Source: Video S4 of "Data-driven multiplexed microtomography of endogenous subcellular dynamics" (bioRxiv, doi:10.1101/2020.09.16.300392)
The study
The authors record 3D refractive index (RI) tomograms of living cells by holotomography and use neural networks, trained on paired RI and fluorescence tomograms of NIH3T3 cells, to infer where six subcellular targets lie.

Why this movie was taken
It is a proof-of-concept perturbation experiment. NIH3T3 mouse fibroblasts were stimulated with platelet-derived growth factor (PDGF-BB, 10 nM in the imaging medium). The large left panel is the measured RI in grey; RI rises linearly with dry mass density. The six smaller panels are network predictions from RI, not recorded fluorescence: actin (green), mitochondria (red), lipid droplets (yellow), plasma membranes (cyan), nuclei (blue) and nucleoli (magenta). Volumes were taken every 0.8 s; the printed clock runs from 00:00 to 03:59 (min:sec). The matching figure gives the box as 76.8 × 55.4 × 12.8 µm; there is no scale bar. When PDGF was added relative to 00:00 is not stated.

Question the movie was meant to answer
Does a fibroblast's shape, or the distribution of its inferred structures, change during growth factor stimulation, and if so where and how fast?

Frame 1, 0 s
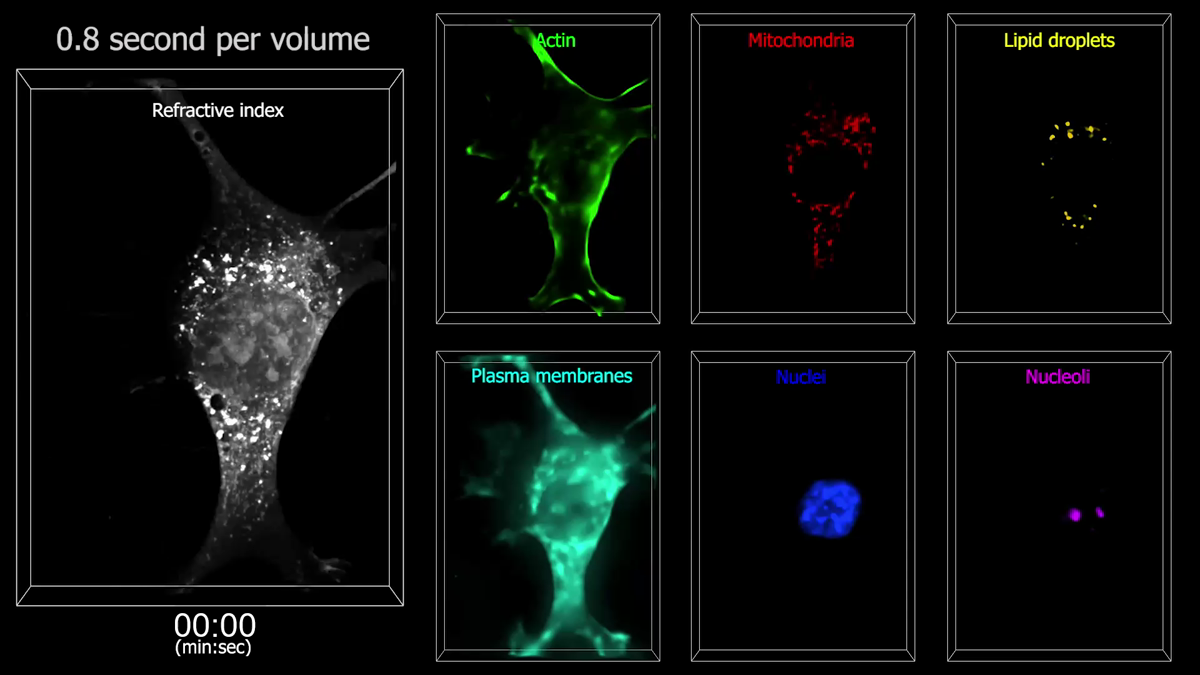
The fibroblast is holding itself stretched between several adhesive extensions, as a spread, contractile mesenchymal cell does. Its edges curve inward between a broad stalk that splays at its far end and narrower processes on the opposite side, and inferred actin runs along these arcs, consistent with tension-bearing bundles anchored at the tips. One corner of the stalk's splayed end already ends in a textured, fan-like foot with finger-like RI ridges, probably a small ruffle or a folded edge. On the flank without a stalk, predicted membrane and actin include a faint, ragged patch and two short spikes beyond the dense body, probably a lamella too thin to add much RI and slender adhesive extensions.

The nucleus fills the thick cell centre. RI shows several dense bodies inside, but the network calls only two nucleoli; others may be chromocenters, which are prominent in mouse nuclei. Bright, dry-mass-rich granules crowd both poles of the nucleus, and only some are assigned to lipid droplets. Inferred mitochondria surround the nucleus and line up into the stalk, probably along microtubules. Round, low-RI inclusions, including one in the broad process opposite the stalk, are probably fluid-filled vacuoles.

In fibroblasts generally, PDGF-BB activates PDGF receptors, and PI3K and Rac then drive Arp2/3-dependent actin assembly, producing lamellipodia and dorsal ruffles within minutes. The experiment asks whether edges and organelles reorganise on that timescale. This single frame establishes a polarised starting shape, not necessarily an unstimulated one, since the time of PDGF addition is unknown.

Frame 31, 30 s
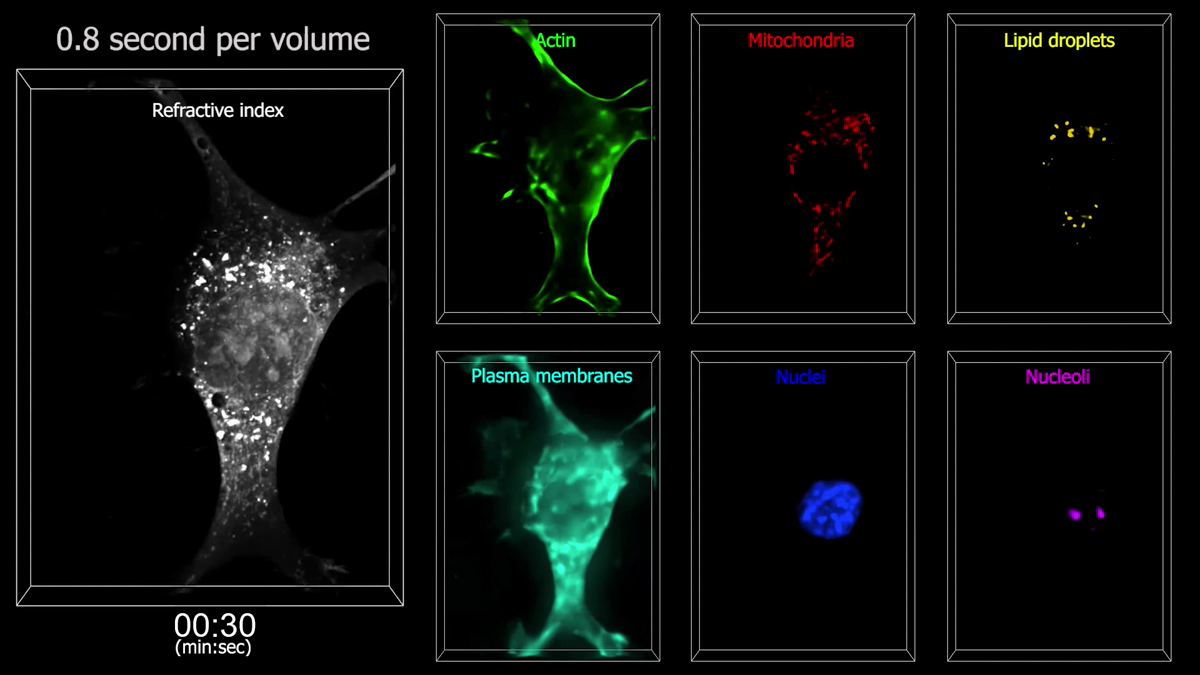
The fibroblast keeps its polarised, tension-bearing shape over these 30 s but is not static at its thin margins. On the flank without a stalk, the faint membrane patch rounds up and its outer edge moves out by just under a micrometre, while the spike nearer the stalk shortens, in inferred actin and membrane alike. Slow lamella extension in one place and withdrawal of a slender process in another is ordinary spontaneous edge turnover. Near-background RI means the lobe's outline rests mainly on the prediction.

In the broad process opposite the stalk, a low-RI vacuole travels about 1 µm toward the body, at nearly 2 µm/min. This is slow for steady motor runs, and drift of process contents toward the body is equally plausible.

At the splayed end of the stalk, inferred actin goes from a patchy band to a more continuous arch between the corners. The RI outline of the arch does not move, so this is more likely a change in how the network classifies this thin region than an edge drawing inward. The textured foot at one corner stays in place. Granules and mitochondria shuffle locally around a nearly stationary nucleus. The second nucleolus is predicted larger, which is more likely a detection change than growth. None of this can yet be attributed to PDGF.

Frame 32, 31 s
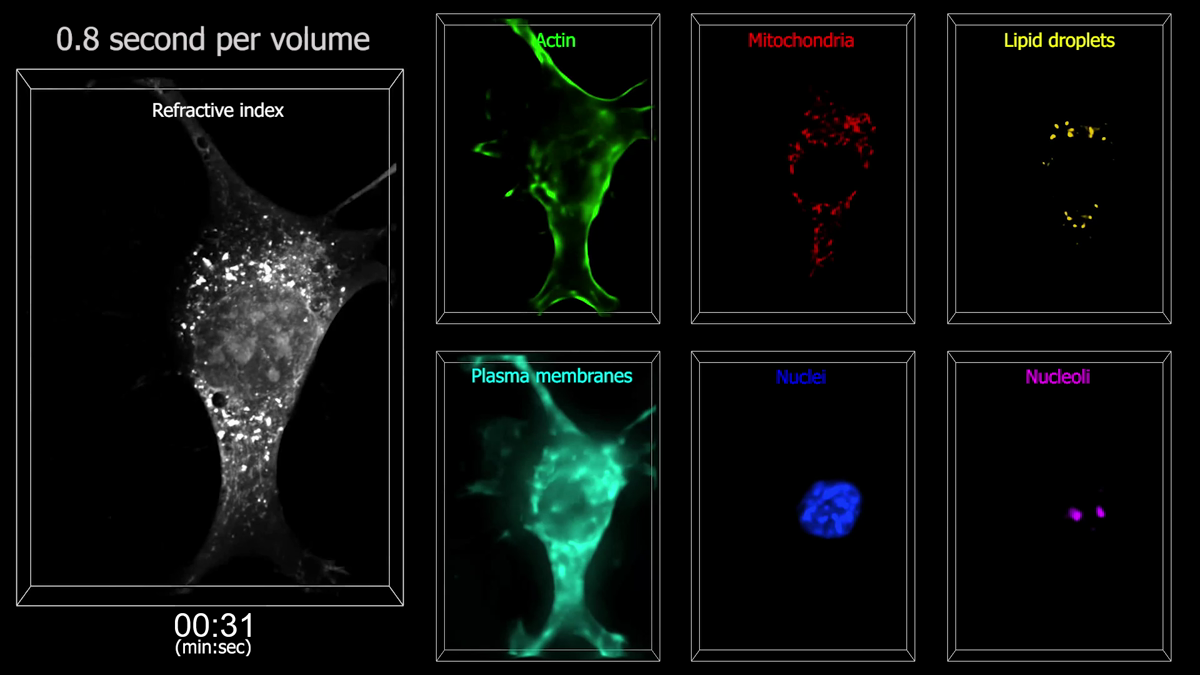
The fibroblast does not visibly change shape in this one-second step, roughly one volume interval: its RI outline, vacuoles, nucleus and most of its granules stay in place. That is expected, because fibroblast edges typically move at micrometres per minute or less, so a second of protrusion or retraction would be barely detectable here.

Inferred actin nevertheless changes in the cell body, where patches over and beside the nucleus brighten, fade or join, and the small isolated patch on the flank shrinks. Stress fibres generally remodel over tens of seconds to minutes, so with RI almost unchanged this is more likely prediction flicker than actin turnover. Small differences in the inferred mitochondria and second nucleolus need the same caution.

The actin arch at the stalk's splayed end persists between its two corners, so it is not a single-volume flicker, though a classification shift remains possible. No PDGF-type ruffle or lamellipodium is evident.

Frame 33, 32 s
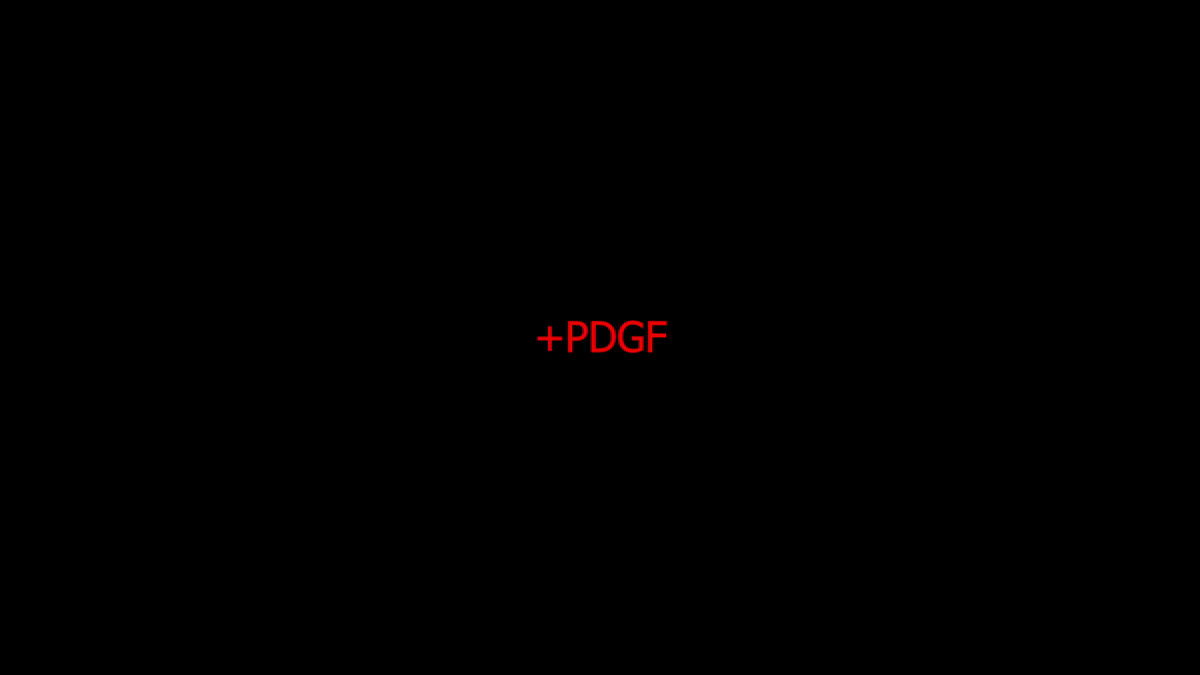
The fibroblast is not shown here: a "+PDGF" card replaces the tomograms, so nothing can be said about its response yet. The card does settle the stimulation order. The cell seen from 0 to 31 s was apparently recorded before PDGF-BB was added, so its stretched, polarised shape can serve as the baseline that the first note left uncertain. The actin arch at the stalk's end, the slight inward shift of the granule-rich flank and the organelle shuffling are then spontaneous behaviour or prediction flicker, not PDGF responses.

The card carries no clock, so the real interval before imaging resumes is unknown. In fibroblasts generally, PDGF receptors dimerise and autophosphorylate within seconds to a minute or so, while Rac-driven ruffling takes minutes. A jump in shape across the card could therefore reflect unrecorded time or disturbance from adding medium, as well as early signalling.

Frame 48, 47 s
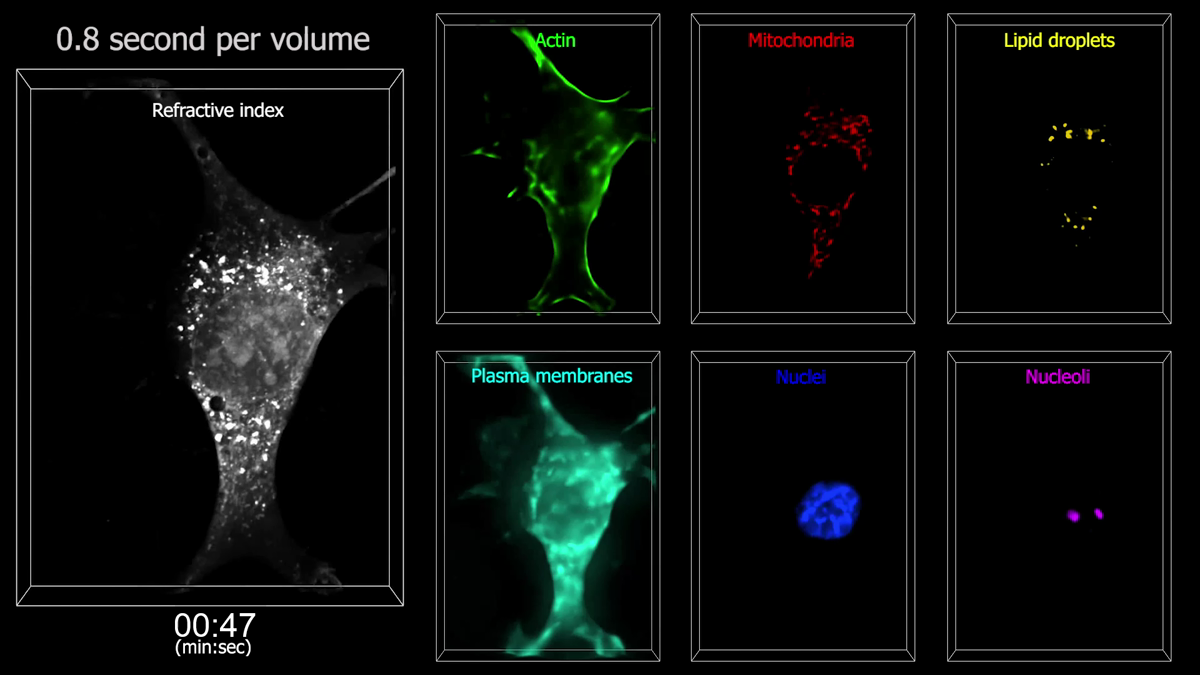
The fibroblast resumes with the same overall architecture it had before PDGF, so neither the addition of medium nor early signalling has collapsed it. Its stalk, opposite processes and concave edges persist, and inferred actin still arches across the splayed stalk, implying that most adhesions still bear tension.

The textured, fan-like foot at one corner of the stalk, present since the start, has swung and drawn in by about 1 µm. It is therefore not a new ruffle, but it may be losing its grip. On the granule-rich flank the faint membrane patch now reads as a rounded lobe, continuing the rounding already under way before PDGF, and the spike nearest the stalk has shrunk to a dot. The vacuole in the broad process has moved about 1.5 µm closer to the body across the card.

The clock reads 00:47, so if it ran through the card, no more than about 15 s have passed. In fibroblasts generally, receptor phosphorylation and PI3K signalling may be starting by then, but both are invisible here. Since all three changes fall within the unrecorded gap, medium handling or plain continuation of earlier motion explains them as well as PDGF. Mitochondria, lipid droplets and the nucleus keep their arrangement.

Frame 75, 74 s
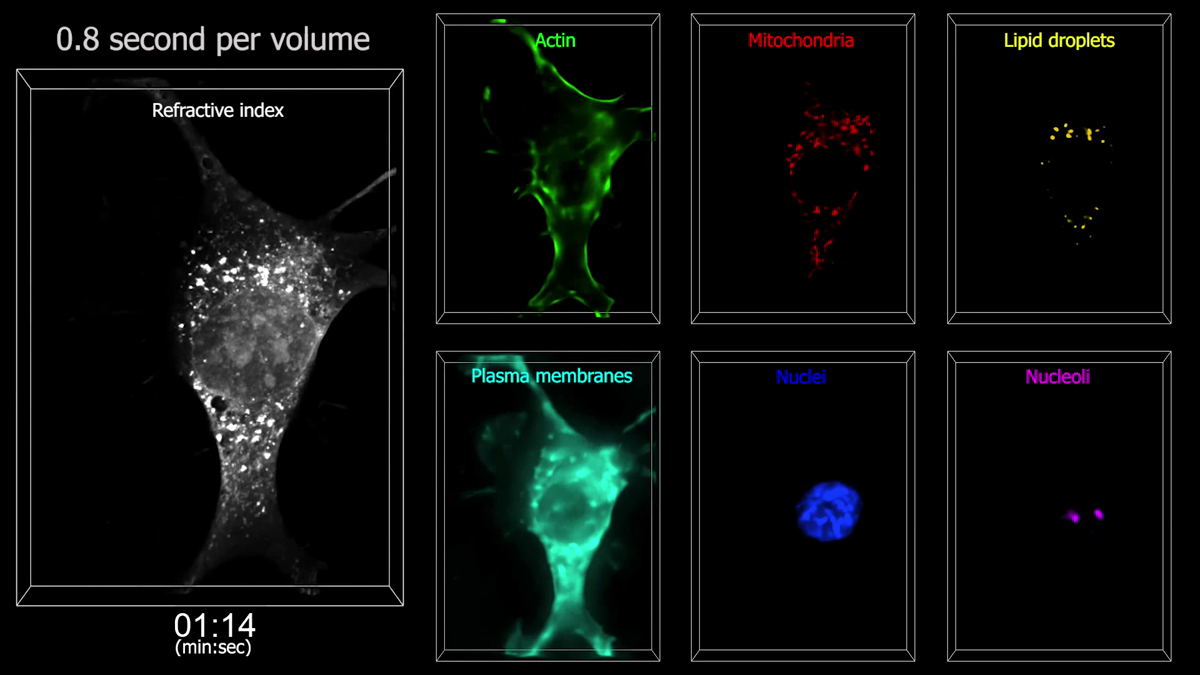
The fibroblast begins to change at several margins within about half a minute of imaging resuming, the first plausible PDGF response. On the flank opposite the granule-rich one, beside the base of the stalk, a second thin lobe appears: predicted membrane there is almost absent at 47 s, is present by about 52 s and covers roughly 14 µm² by 68 s. Fine RI fibres emerge at the same place from about 60 s, so measured dry mass supports it. It was not evident before PDGF, and a new lamellipodium, probably driven by PI3K, Rac and Arp2/3, would fit.

The first lobe, already rounded at 47 s, extends by less than a micrometre, and a short inferred actin segment appears at its outer border with a barely detectable RI spot nearby. Its growth continues a pre-PDGF trend.

Meanwhile one corner of the stalk withdraws: its fan-like foot loses about 3 µm of reach and shrinks in RI, at about 6 µm/min. That speed fits release of a weak adhesion and recoil under tension. The waist and the other corner hold. The vacuole in the broad process moves a further 1.7 µm toward the body.

Inferred mitochondria look more dot-like, but simultaneous changes in several predictions make fission an unsafe conclusion.

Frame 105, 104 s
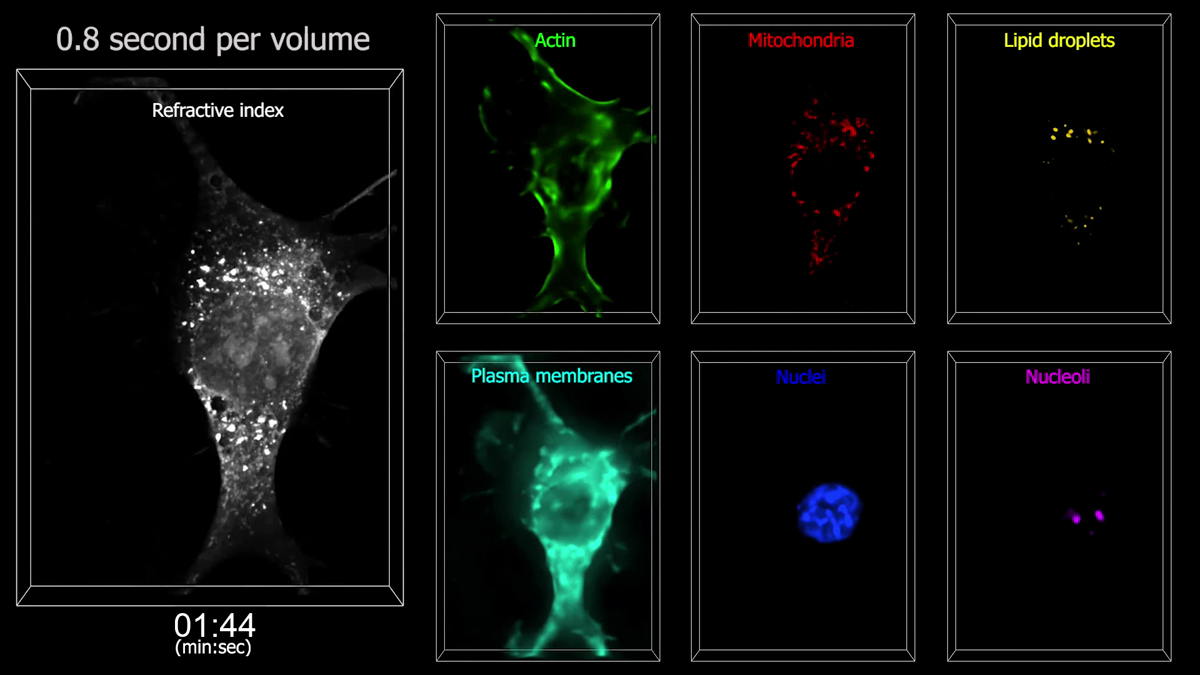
The fibroblast is now spreading thin sheets from two flanks while giving up one of its anchors. On the flank beside the stalk's base, the second lobe grows to about 22 µm² and its RI fibres brighten, with a faint RI web starting to bridge them to the body. On the granule-rich flank, the first lobe's edge creeps out by roughly half a micrometre and inferred actin lengthens from a short segment into a curved line along its margin. Two sites acting together fit a cell-wide cue such as PDGF driving Rac and Arp2/3 better than one local fluctuation, although cause is not shown.

The fan-like foot at one stalk corner has now mostly withdrawn, leaving a narrow tip and a thin side spur like a retraction fibre, so that adhesion probably did release. The waist and the other corner hold. Inferred actin along the arch dims and breaks up at the same end.

The broad process beside the first lobe is thinning: its RI falls, while its vacuole travels nearly 3 µm toward the body, about 5–6 µm/min. Contents are probably being drawn into the cell body. Low-RI vacuoles at the process-side pole of the nucleus become larger or clearer, and may be swelling or fusing. The nucleus and nucleoli hold position, and inferred mitochondria include short threads again, which argues against progressive fission.

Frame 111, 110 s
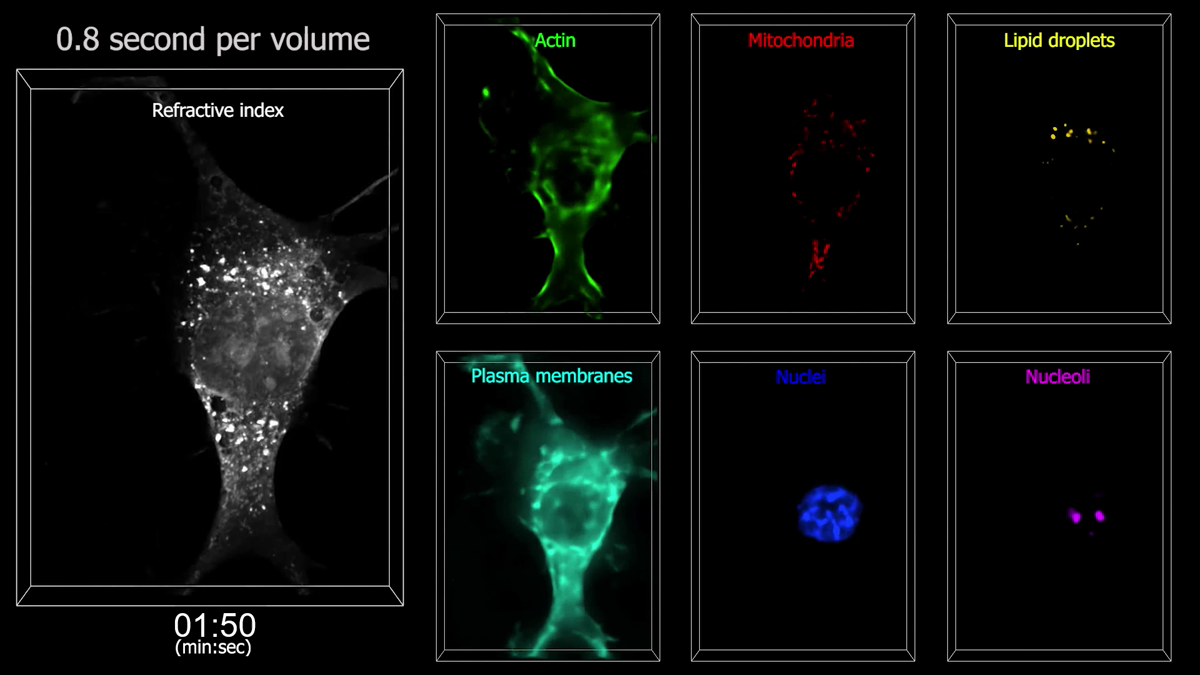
The fibroblast's thin margins stay in place while its recorded RI drops across the whole cell. From about 108 s, body RI falls together with inferred mitochondria, membrane, nuclear and lipid signals. The inferred actin line on the first lobe dims and breaks within the same few seconds, leaving a bright outer spot and faint fragments. A loss shared by unrelated structures points to a small axial shift or settling of the thick body, not to local actin disassembly at the edge. The membrane lobe itself does not retreat.

The second lobe, beside the base of the stalk, keeps its area, and its RI fibres and the web joining them to the flank persist, so this site does not depend on the fading predictions alone. The stalk's waist holds, and inferred actin sharpens along its concave sides near the splayed end. Those bundles probably still bear tension, though their brightening need not mean added force.

Inferred mitochondria thin out around the nucleus but stand out as thicker threads in the stalk. RI granules hardly move, so transport is unlikely. The nucleus and its two predicted nucleoli also hold within about a micrometre.

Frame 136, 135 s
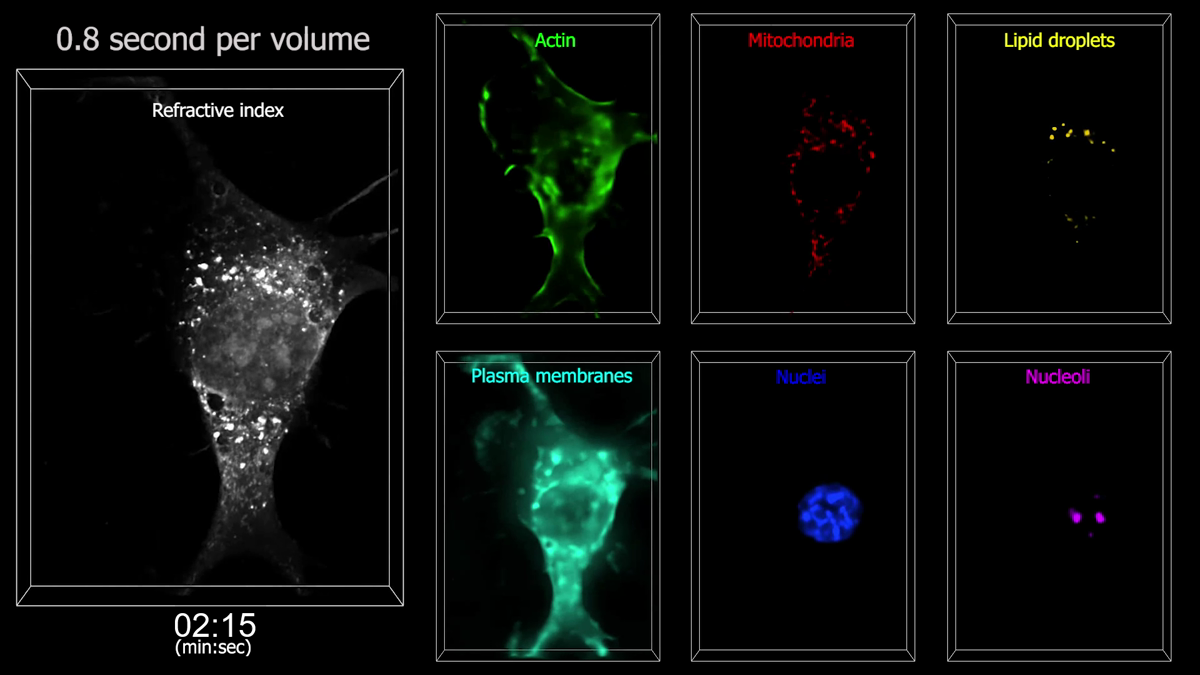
The fibroblast rebuilds inferred actin along the margin of its first lobe. The curved line recovers from about 114 s and thickens, and a short hooked segment appears near where the lobe rejoins the body and persists for over ten seconds. The lobe's predicted edge also advances by about another half micrometre, bringing its extension since imaging resumed to nearly 2 µm, or a little over 1 µm/min. Slow net protrusion with an actin-rich border fits a lamellipodium in which Rac–Arp2/3 assembly only slightly outpaces retrograde flow, as happens in fibroblasts generally. Near-background RI still makes this mainly a prediction.

The second lobe gives firmer evidence, since its RI keeps rising: the web between the stalk-side flank and the fibres beyond fills in, and the dense edge of the body behind it has moved outward by about a micrometre since imaging resumed. The body is therefore broadening where it meets the stalk, although the stalk's waist is unchanged.

The vacuole in the broad process slows to under 2 µm/min as it reaches the base, and the process stays thin. Inferred mitochondria reappear around the nucleus as the thick stalk threads become finer, which favours recovery from an axial shift over transport. The nucleus and two main nucleoli hold position.

